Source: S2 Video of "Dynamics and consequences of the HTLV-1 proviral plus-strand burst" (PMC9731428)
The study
The authors use human CD4+ T-cell clones naturally infected with HTLV-1 (one provirus copy per cell), carrying a reporter for the viral protein Tax. They follow when single cells express Tax and compare the behaviour of expressing and non-expressing cells.

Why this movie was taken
It belongs to the single-cell motility experiments. Cells of clone d2EGFP TBX4B were sorted into reporter-positive and reporter-negative groups, mixed 1:1 and seeded on a polymer (PDMS) grid of 500 µm x 500 µm microwells. No drug treatment is mentioned. Single panel: phase contrast overlaid with green and red fluorescence. Green is d2EGFP, a short-lived GFP reporting Tax expression; cells seen only in phase are reporter-negative; red is YOYO-3 Iodide, which labels dead cells. Incucyte S3, 10x objective. The printed clock runs from 0 to 57 min; with 20 frames this fits the 3 min interval (the paper gives 3 or 4 min). Scale bar 20 µm.

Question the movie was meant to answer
How do individual green and non-green cells move over about an hour, and is their movement the same or different?

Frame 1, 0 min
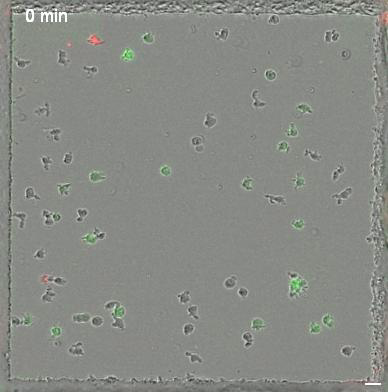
Each living cell here is a CD4+ T cell from one HTLV-1-infected clone, carrying a single provirus in the same genomic site. In such clones the proviral plus strand is mostly silent and fires in bursts. Tax made in a burst amplifies viral transcription and alters host genes, including ones for adhesion and the cytoskeleton. Because d2EGFP turns over within hours, its signal marks recent Tax expression, with some lag. T cells crawl by pushing out actin-rich protrusions at the front and squeezing the rear forward with myosin. The experiment asks whether a burst changes that crawling while both groups share one well.

At the start, reporter-negative cells outnumber positive ones in this well despite the 1:1 mix, perhaps through uneven seeding or reporter decay after sorting. Many negative cells are stretched, bent or pinched into lobes, shapes typical of polarised, crawling lymphocytes, though some are round. Many d2EGFP-positive cells have a broader body with short projections on several sides, suggesting weaker polarity, but at least one is tapered. A few cells touch or cluster, and YOYO-3 marks only a few dead ones, so most of the population is viable. Shape only hints at motility; one frame cannot show speed or direction.

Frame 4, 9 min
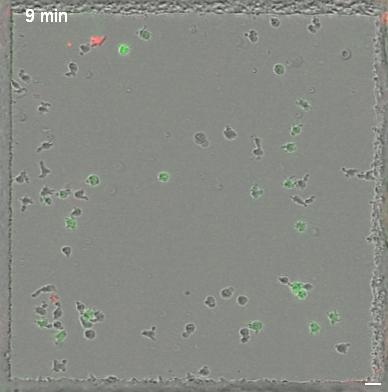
Over these 9 minutes the population actively crawls, and reporter-negative cells make the longest trips. One lobed negative cell travels about 60 µm, roughly 6-7 µm/min. Two negative neighbours set off in opposite directions, one covering about 60 µm and the other about 30 µm, while debris nearby stays put. This argues against fluid drift and for self-directed migration without a shared cue. These cells keep elongating and kinking, as expected if actin pushes the front and myosin contracts the rear.

Many isolated d2EGFP-positive cells shift by 10 µm or less. They re-form their projections without going far, so they are not inert and may lack one stable front. The groups overlap, though: rounded negative cells barely move and one isolated positive cell covers about 15 µm.

Contact complicates the comparison. One positive with a single negative attached covers about 30 µm as its partner swings round to lead, and another, joined to several negatives, shifts about 26 µm in the last 3 minutes; both may be pulled. A YOYO-3-labelled dead cell moves with an attached live negative, so it is probably being towed.

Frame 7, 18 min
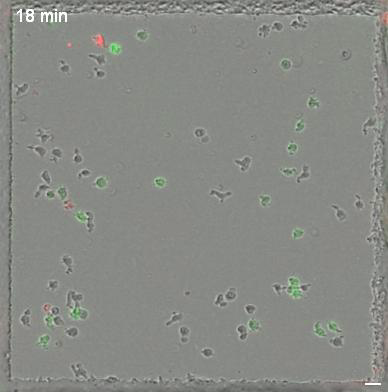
Reporter-negative cells keep crawling farther, and a rounded outline does not mean a stationary cell. One compact negative near the well centre, already displaced about 30 µm by 9 min, speeds up over successive 3-minute steps from about 9 to 14 to 20 µm, and stretches into lobes only in the last. Its drive to move therefore persists through round phases, probably as the front is rebuilt. A nearby lobed cell covers about 75 µm (~8-9 µm/min), and two negatives near one wall separate in opposite directions, again arguing against drift.

Most isolated d2EGFP-positive cells shift about 5-15 µm while reshaping their projections, though one near the cluttered corner manages about 20 µm.

Contact may slow negatives too: two stay attached to a compact positive group, which hardly moves. Tax is known to raise ICAM-1 (PMC4810264), so stronger adhesion could contribute. The YOYO-3-labelled cell that was moving with a negative shifts about 16 µm more by 12 min, then lies among negatives and a positive, so live neighbours probably still carry it. A second YOYO-3-labelled cell is sharp beside positives at 12 min; a faint out-of-focus glow nearby at 9 min suggests that it settled from the medium already dead.

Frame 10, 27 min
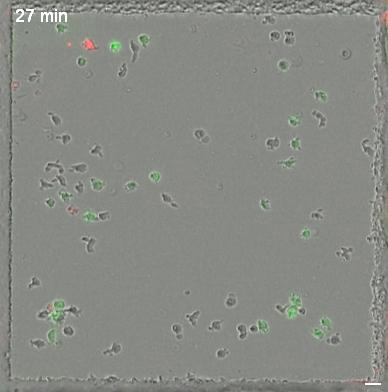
Reporter-negative cells still travel farthest, and contact with a d2EGFP-positive cell does not necessarily hold them. One negative beside a positive leaves and crawls about 70 µm (~8 µm/min), while that positive stays within roughly 11 µm of its start, repeatedly reshaping its projections. Two central negatives separate in opposite directions, covering about 65 and 45 µm, which fits persistent, self-directed polarity. Several rounded or paired negatives barely move, so the groups still overlap.

Most isolated positives shift about 4-13 µm: their cortex remains active, but protrusion is probably not sustained at one front. Whether Tax causes this cannot be judged here.

Near one corner, two mixed groups merge within 3 minutes around a YOYO-3-labelled cell, then stay together; the positives were probably dragged by attached negatives.

Two dim positives appear abruptly in open areas, at 21 and 24 min. GFP maturation makes such sudden switch-on unlikely, so they probably settled from the medium. Late settling could also contribute to the initial imbalance between groups.

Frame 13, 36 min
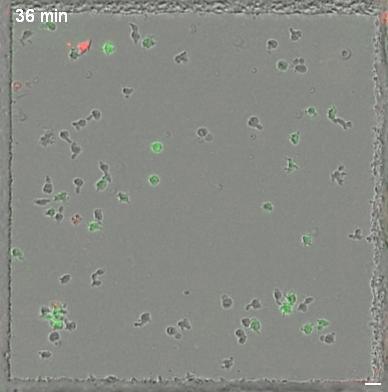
Reporter-negative cells keep up sustained crawling, and one now brushes past a d2EGFP-positive cell without stopping. It covers about 88 µm at a fairly steady ~10 µm/min, consistent with one persistent actin-rich front, and ends against a second positive. Brief contact therefore does not necessarily arrest a negative cell. Some negatives stay nearly in place, and a few carry several projections, so that shape is not exclusive to positives.

Most isolated positives shift only about 4-7 µm while reshaping, though one moves about 17 µm. Two others move about 23-26 µm after a negative bridges them at 30 min. One then stretches out behind that negative, so it is probably being towed, with adhesion transmitting the negative's pull.

The settling explanation gains direct support: a positive appears as a defocused halo at 30 min and is sharp by 33 min. A negative probably lands then too and soon becomes lobed. The newly landed positive stays round, so some low motility may reflect recent attachment rather than Tax.

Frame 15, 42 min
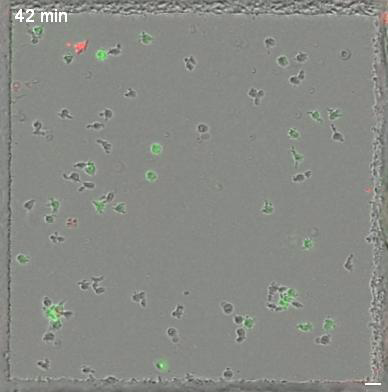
Negative cells appear to be moving d2EGFP-positive partners: two positives, each with an attached negative leading, travel about 25 µm in 6 minutes. Both pairs keep pace across both 3-minute steps, as expected if adhesion passes the negative's traction to its partner, though the positive may contribute. Many unattached positives shift only about 1-13 µm while reshaping.

The adhesion can release. The stretched positive near the far wall parts from its negative by 42 min, rounds up into a spiky body and stays within about 4 µm of its position, while the negative moves off. A free negative crosses about 50 µm, so fast crawling needs no partner.

Negatives also gather: one joins a mixed group, and several now line one side of its positives. Tax-raised ICAM-1 could favour such contacts, but chance encounters by motile cells might suffice.

Another positive appears in an open area at 42 min, probably freshly settled.

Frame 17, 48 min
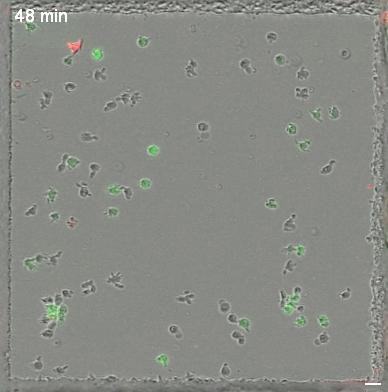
Towing now looks more convincing because a d2EGFP-positive cell follows its attached negative around a turn. The negative leads first one way, then nearly sideways, and the positive trails about 18 µm, then 12 µm. This fits traction passing through adhesion, although the positive may still push. Elsewhere a negative lets go of its positive and crawls about 30-35 µm, while the positive stays within roughly 5 µm.

Contacts keep turning over. A lone positive near one wall gains a chain of two negatives, while a mixed group in the opposite half loses negatives from the side they had lined. Three negatives also line up with no positive among them, so contact alone need not reflect Tax-raised adhesion.

The negative that left the stretched positive crawls about 48 µm (~8 µm/min), and another free negative covers about 60 µm (~10 µm/min). A lone positive near the far wall gains a second positive at 45 min; a faint out-of-focus glow there at 42 min suggests that it too settled. The positive out of focus at 42 min now lies flat with projections but shifts only about 7 µm: it has probably just landed, so attachment and reshaping precede any sustained crawling.

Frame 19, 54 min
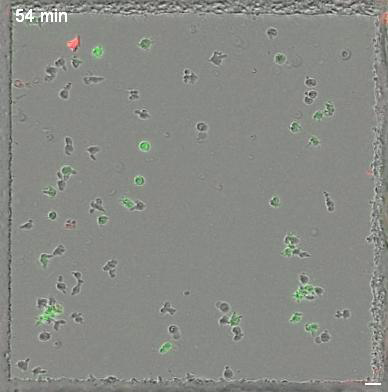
Negative contacts keep turning over, while some d2EGFP-positive cells now move noticeably without a partner. The chain of three negatives has already broken up by 51 min, whereas two others converge on a positive pair near the far wall. Free negatives still go farthest: two cover about 38 and 44 µm (~6-7 µm/min), the first ending broad with several projections, so that shape can follow fast crawling.

Towing continues: one positive follows its negative for about 23 µm in two similar steps. Yet two positives with no visible partner move about 16-18 µm each, one becoming elongated. These cells can probably polarise, so their usual short displacement suggests less sustained polarity rather than inability to crawl.

One lobed negative moves on about 27 µm, away from a small round body that it had been lying beside. That body has kept the same position since early in the movie, so it is debris rather than a piece shed here. The contrast between the crawling cell and the fixed particle is another sign that the movement comes from the cells.

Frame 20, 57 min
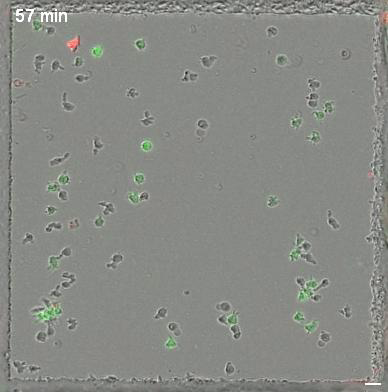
Negatives keep generating most of the movement, and the pairs now show how a partner may be held. One negative has a rounded body joined by a narrow stalk to its d2EGFP-positive partner, and both shift about 9-12 µm the same way. The stalk is probably a uropod, the adhesive rear of a crawling T cell, which would let traction at the front pull the positive. A negative at the mixed group near the far wall has a similar stalk. Another towed positive still follows, moving about 11 µm as its negative turns and rounds. That positive has had a negative attached, apparently the same one, in every frame of the hour, and has ended about 75 µm from its start along a winding path of roughly 200 µm. Contact can therefore outlast many turns.

A free elongated negative covers about 23 µm (~8 µm/min). Most lone positives shift about 8 µm or less while reshaping; one changes from elongated to triangular, so its polarity is unstable.

Over the hour, positives mostly reshape without sustained travel, while many negatives crawl persistently. The groups overlap, and settling and contact confound the difference. Few YOYO-3-labelled cells argue against widespread death as its cause; whether Tax is responsible needs tracking of many cells.

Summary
These CD4+ T cells share one HTLV-1 provirus site but differ in recent Tax expression, reported by d2EGFP. T cells crawl when actin pushes one stable front and myosin pulls in the rear.

From 0 to 27 min, reporter-negative cells made most long trips, the fastest at about 6-9 µm/min, and neighbours went in opposite directions, which argues against fluid drift. Some rounded negatives stayed put, but one compact negative kept moving and sped up by 18 min. Isolated positives kept remodelling their projections but mostly shifted about 4-15 µm per 9 min.

Negatives apparently towed some positives from the first 9 min onward. One positive had a negative attached in every frame of the hour and turned with it by 48 min; other pairs separated. Between 21 and 45 min, several positives appeared in the well; one came into focus between 30 and 33 min, showing that cells were still settling. By 54 min, two positives with no visible partner had moved about 16-18 µm each. By 57 min, a pair of positives near the far wall had gained two negatives. YOYO-3 marked few cells throughout, and at least one of these probably settled already dead.

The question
The movement differs on average but overlaps: many negatives crawl fast and persistently, whereas most unattached positives reshape with little travel. Among cells that could be linked between frames (404 negative and 242 positive steps), the median 3-min displacement is about 10 µm for negatives and 4 µm for positives; about a third of negative steps but only 5% of positive steps exceed 15 µm. At 27 min, a negative has covered about 70 µm while its former positive neighbour stays within 11 µm; at 36 min, another negative has covered about 88 µm. Several lone positives followed through the hour end only about 10-40 µm from their starts. Slow negatives and the mobile positives at 54 min show the overlap.

The movie answers this partly. It shows one well, repeated steps of a cell are not independent, and fast cells in crowds are hard to link; late settling and contact confound comparison. It cannot show that Tax causes the slowing, or exclude sorting and clone-state effects. Other work points the opposite way in some settings: Tax induces Gem, which promotes migration of infected cell lines (PMC3937318).

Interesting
1. Negatives appear to tow positives (0-57 min), sometimes through a uropod-like stalk. The hour-long pair moved its positive about 75 µm net, so adhesion could make poorly motile cells travel. Joint movement is clear; who pulls is moderately certain. Traction-force imaging, uropod markers and ICAM-1/LFA-1 blockade would test it.

2. Negatives accumulate around some positives: near the far wall, a positive alone at 36 min has a second positive and two negatives beside it by 57 min. Tax-raised ICAM-1 (PMC4810264) could hold them, perhaps favouring virological synapses, although chance capture by motile cells is possible, and HBZ can also activate ICAM-1 (PMC9994761), so negatives need not lack it. Confidence is low to moderate. Compare contact lifetimes for all pair types with randomised tracks, block ICAM-1, and image Gag and Env at contacts.

3. Many positives protrude on several sides without advancing, which suggests unstable polarity rather than inactive actin. Confidence is moderate, since fast negatives can be multi-projectioned too, and recently landed cells also reshape before travelling. Image F-actin, myosin and the centrosome at higher speed in fully settled cells, following each before, during and after a burst, with and without Tax depletion.

